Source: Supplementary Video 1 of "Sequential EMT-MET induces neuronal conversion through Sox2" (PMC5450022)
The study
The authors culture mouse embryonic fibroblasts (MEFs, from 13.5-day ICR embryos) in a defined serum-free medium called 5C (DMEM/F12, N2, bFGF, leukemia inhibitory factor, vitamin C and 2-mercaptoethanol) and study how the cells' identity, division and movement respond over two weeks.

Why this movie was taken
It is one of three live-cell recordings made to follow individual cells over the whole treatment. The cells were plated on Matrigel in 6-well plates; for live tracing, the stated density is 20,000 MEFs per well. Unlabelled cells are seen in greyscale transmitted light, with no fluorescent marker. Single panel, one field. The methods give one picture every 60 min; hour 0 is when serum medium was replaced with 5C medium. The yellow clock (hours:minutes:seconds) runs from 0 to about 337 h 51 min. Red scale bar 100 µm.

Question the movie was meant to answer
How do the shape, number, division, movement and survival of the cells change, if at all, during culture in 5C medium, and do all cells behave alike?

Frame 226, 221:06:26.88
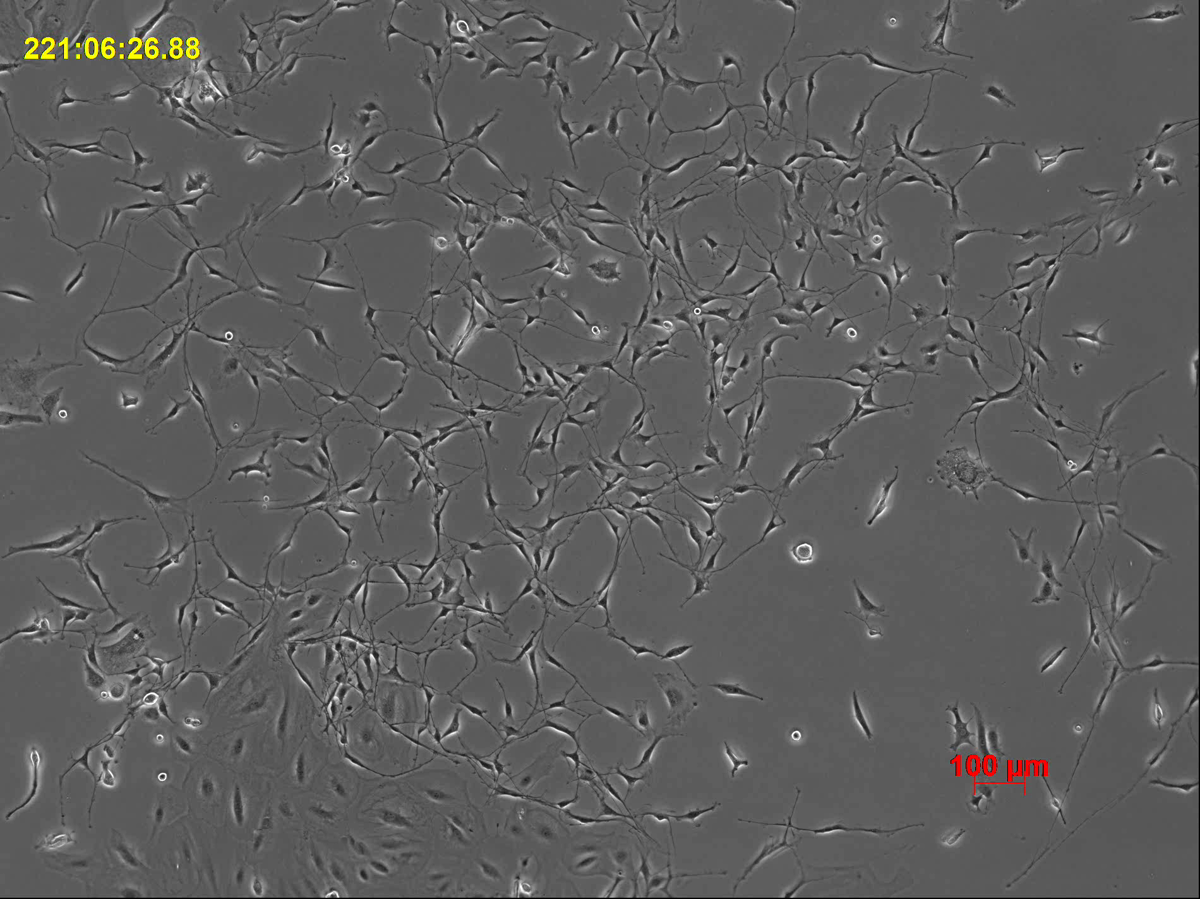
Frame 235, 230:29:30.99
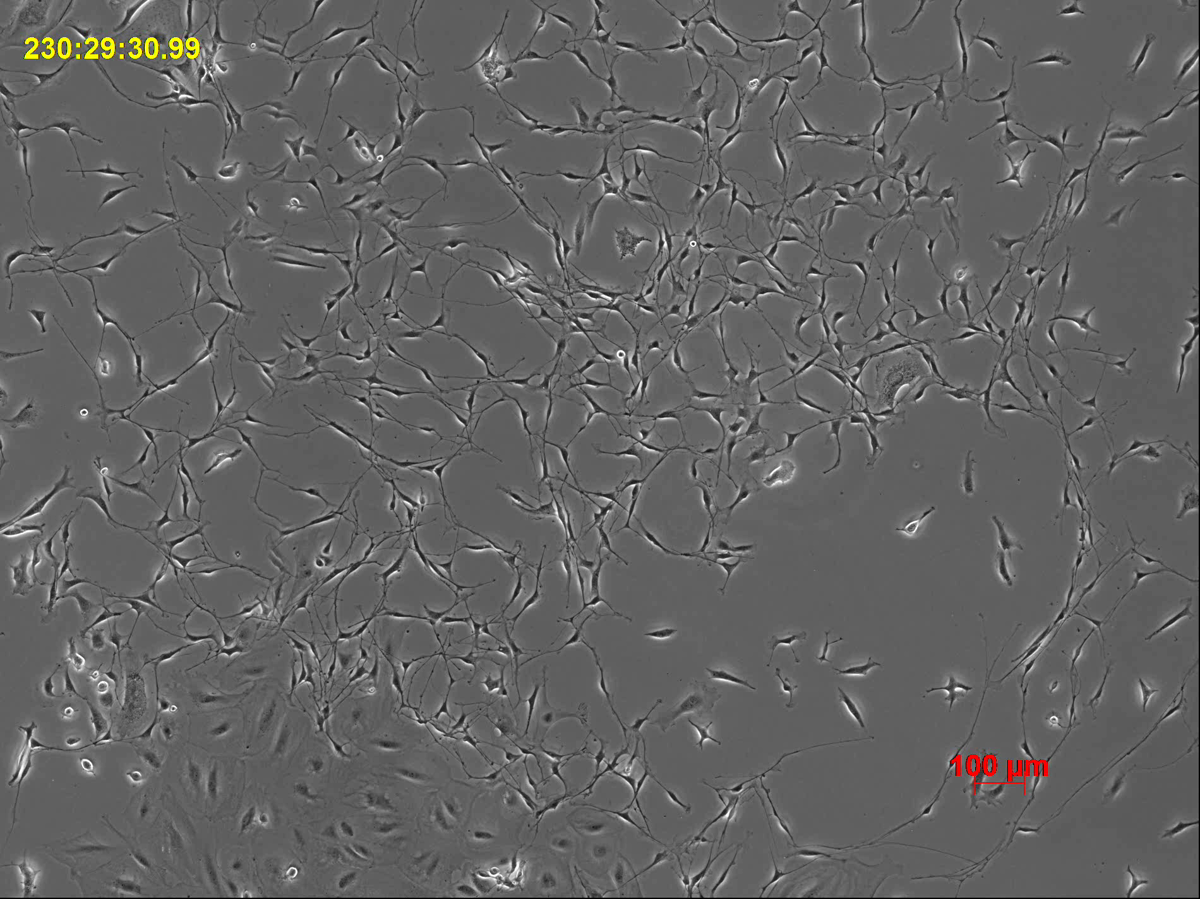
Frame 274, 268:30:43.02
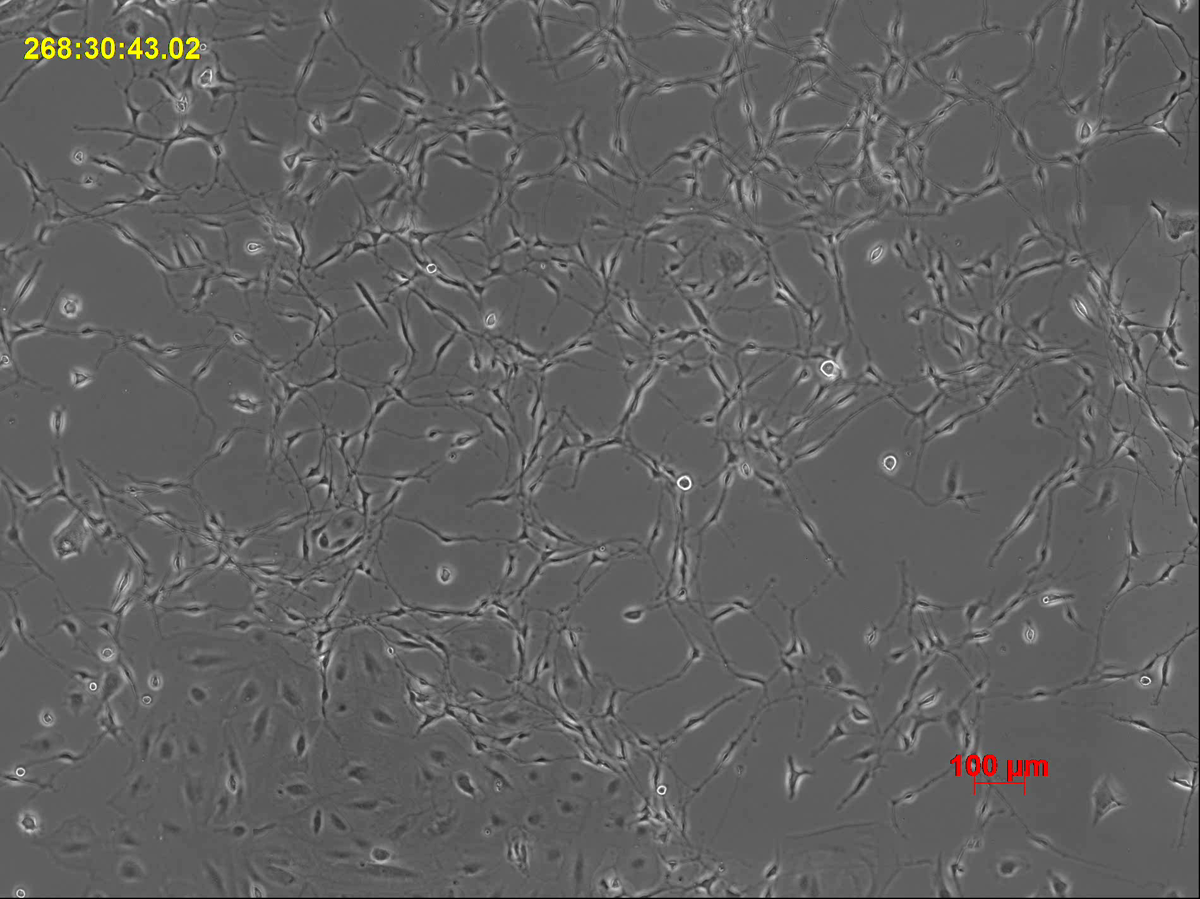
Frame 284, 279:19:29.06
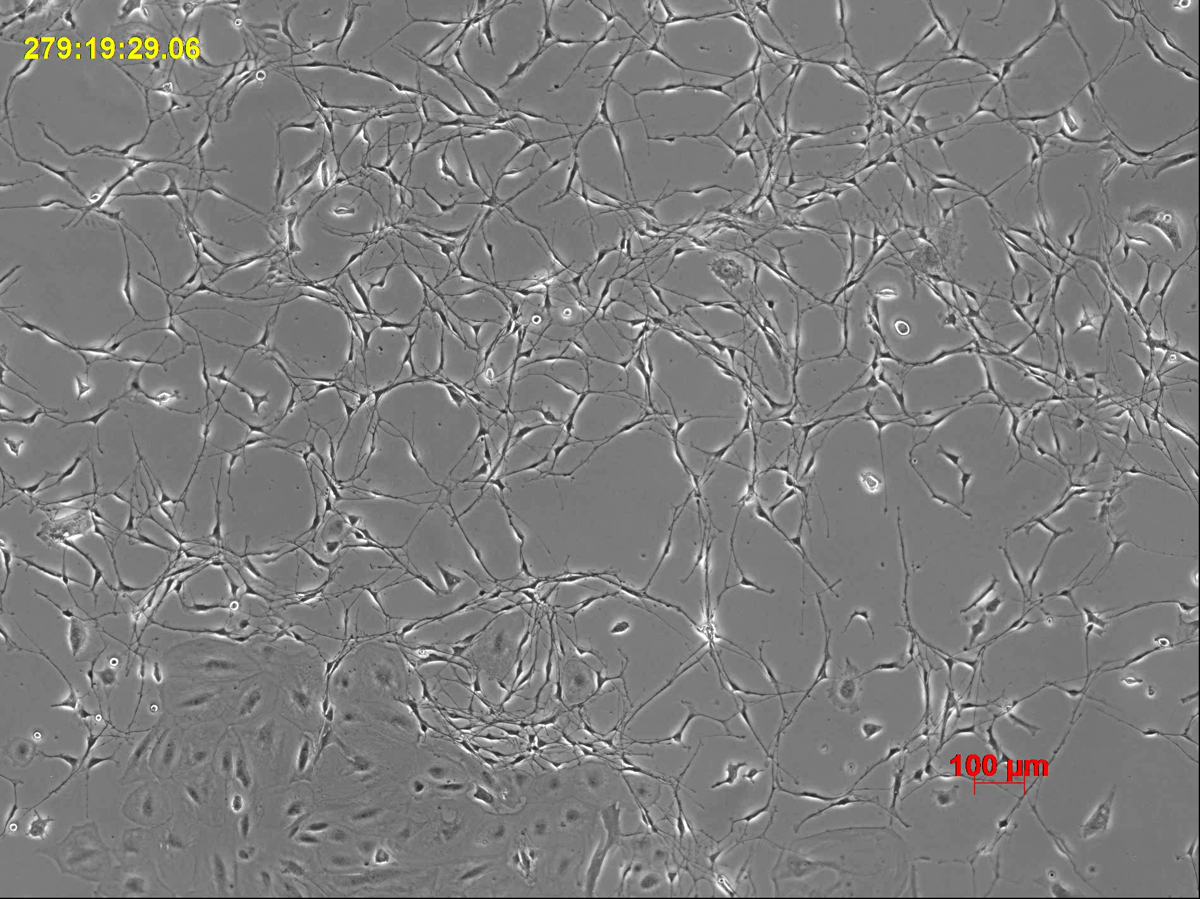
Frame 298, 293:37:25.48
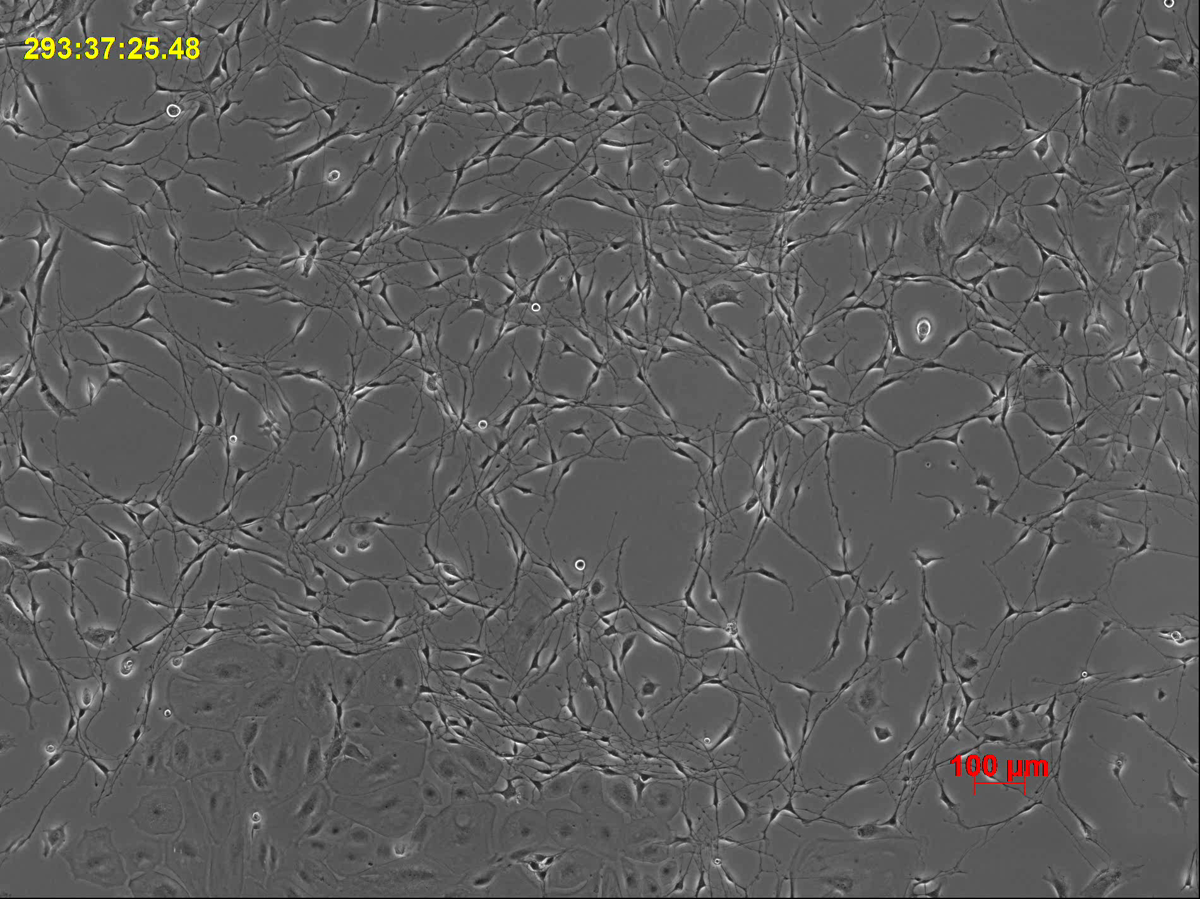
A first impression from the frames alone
A compact pair of dark bodies stays together in the network for about 135 hours. Two small, dark, rounded bodies lie side by side in nearly every sampled picture from about 201 h to 338 h. They drift slowly, perhaps 150 µm in all, while the slender cells around them rebuild their links within hours. Around 250–280 h a faint broad margin seems to enclose both. They could be one binucleate flat cell, two sister flat cells that stopped dividing, a cell-in-cell pair or a non-migratory cell type. The earlier notes do not mention them. The network also keeps an open ring or loop near them in several pictures. The lasting position and pairing are seen, but identity between pictures about ten hours apart is inferred.

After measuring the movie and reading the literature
Two small cells linger beside one flat cell
In one example, a small round cell appears to divide at about 200 hours and the two resulting cells stay near each other and beside one broad flat cell for about four days; one then sits apart for about 30 hours, so the 'pair' seen in the still pictures is not always the same two bodies.

In a network of slender cells that rearranges within hours, the first reader saw two dark bodies apparently side by side from 201 to 338 h. Hourly frames show one small group of real cells there, but the pair has a beginning, changes its make-up and ends as a trio. This is one case.

Before 199 there is a single compact body. It turns phase-bright at 199-202, and from 205 two touching bodies lie in its place. A division is the simplest reading, but there is no DNA label, other bright episodes produced no extra cell, and summed area is not conserved. For about a day the two sit in contact. They then move onto or beside a broad flat cell, and from 244 to 297 lie outside its edge. That edge is the 'faint broad margin', and the flat cell has its own nucleus. The pair is therefore not one binucleate cell, and probably not a cell in a cell. The two are apart at about 278-289 and close again by 293.

From 298 one body sits 40-60 µm away and becomes a bright sphere, while the flat cell contracts. In the stills from about 306 to 327 the apparent pair is one small cell plus the contracted flat cell. From 328 no separate sphere is visible, and at 336 there are three bodies. Either the absent cell rejoined or the remaining one divided; I lean to rejoining, weakly. Drift of about 150 µm survives correction for stage jumps.

No independent movie repeats this. S3 overlaps the same field. In the rest of S3, 2 of 12 candidates show compact cells touching for roughly 15-30 h in the colony, so shorter contacts are ordinary. S2 gave none in four inspected, with a tracker that fragments the known pair.

The source paper's 'shrunken' class matches the shape, but doubles in about 30-55 h while these cells show no clear division for about 125 frames. Its traced examples are expanding groups. Slowly dividing macrophages supported by neighbours are known contaminants of MEF cultures and remain an untested rival. Muscle satellite cells already show sisters that remain together or rejoin. What is left is a longer single example of familiar behaviour. Attraction between the cells, mechanism and identity are untested. A nuclear label, a macrophage marker and ten-minute imaging would decide.

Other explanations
One binucleate flat cell: excluded for the pair (under 3%); the flat cell has a third nucleus and the bodies separate by tens of µm.
Cell-in-cell: about 5%; both are outside the flat outline in 244-297; overlap at 239-243 is unresolved.
Two unrelated compact cells meeting at 199-204: about 25%; hourly sampling, crowding, a stage jump at 202 and non-conserved area allow it; against it, one body beforehand and no second compact cell obvious in the crops.
Debris: excluded (under 2%); bodies change shape and stay for days.
Second division of the remaining cell at 329-336, with the other dead: about 35%. For: a bright phase then two similar small bodies, as at 199-205. Against: a check and area in a check, both weak.
Resident macrophages of the embryo rather than converted fibroblasts: about 40%, compatible with sisters. They contaminate MEF cultures, can divide slowly (doubling over 5 days for one mutant genotype) and are supported by non-macrophage neighbours. Slow division here favours this over 'shrunken' cells; no marker tests it.

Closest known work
Nearest: PMC3157006 (opened), muscle satellite cells by time-lapse; daughters often remain associated or reassociate after brief separation, some 23+ h to the end of filming, and unrelated cells associate about as long. Same: doublets persist, part and rejoin. Left as new: only a longer single case (about four days) in MEF culture, with a shared flat neighbour.
PMC10721173 (opened): contaminating macrophages in MEF neuronal reprogramming, slow proliferation supported by neighbours; possible identity; no pair tracking in the passages read.
PMC8025021 (opened): asymmetric fibroblast division in neuronal reprogramming; fate differences within a day, no long association in the passages read.
PMC4696146 (opened): original 5C medium; shrinking of cells and nuclei, no pair behaviour in the passages read.
PMC5450022: source paper.

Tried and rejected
Broad margin enclosing the pair: rejected, it is the edge of a third, flat cell. Each bright rounding as a division: rejected, several resolve with the same count (219, 228, 239-243), which also weakens the 199-204 event. The 313-327 sphere as certainly dead: held back. S3 as a replicate: rejected, same field. 'Shrunken' identity: weakened by doubling times. Rarity: rejected as a claim; the survey (main 7, S2 4, S3 12 tracks counted under its rule, at least 20 h) is not a rate because most inspected candidates are false and the known pair is fragmented. A check printed nothing.

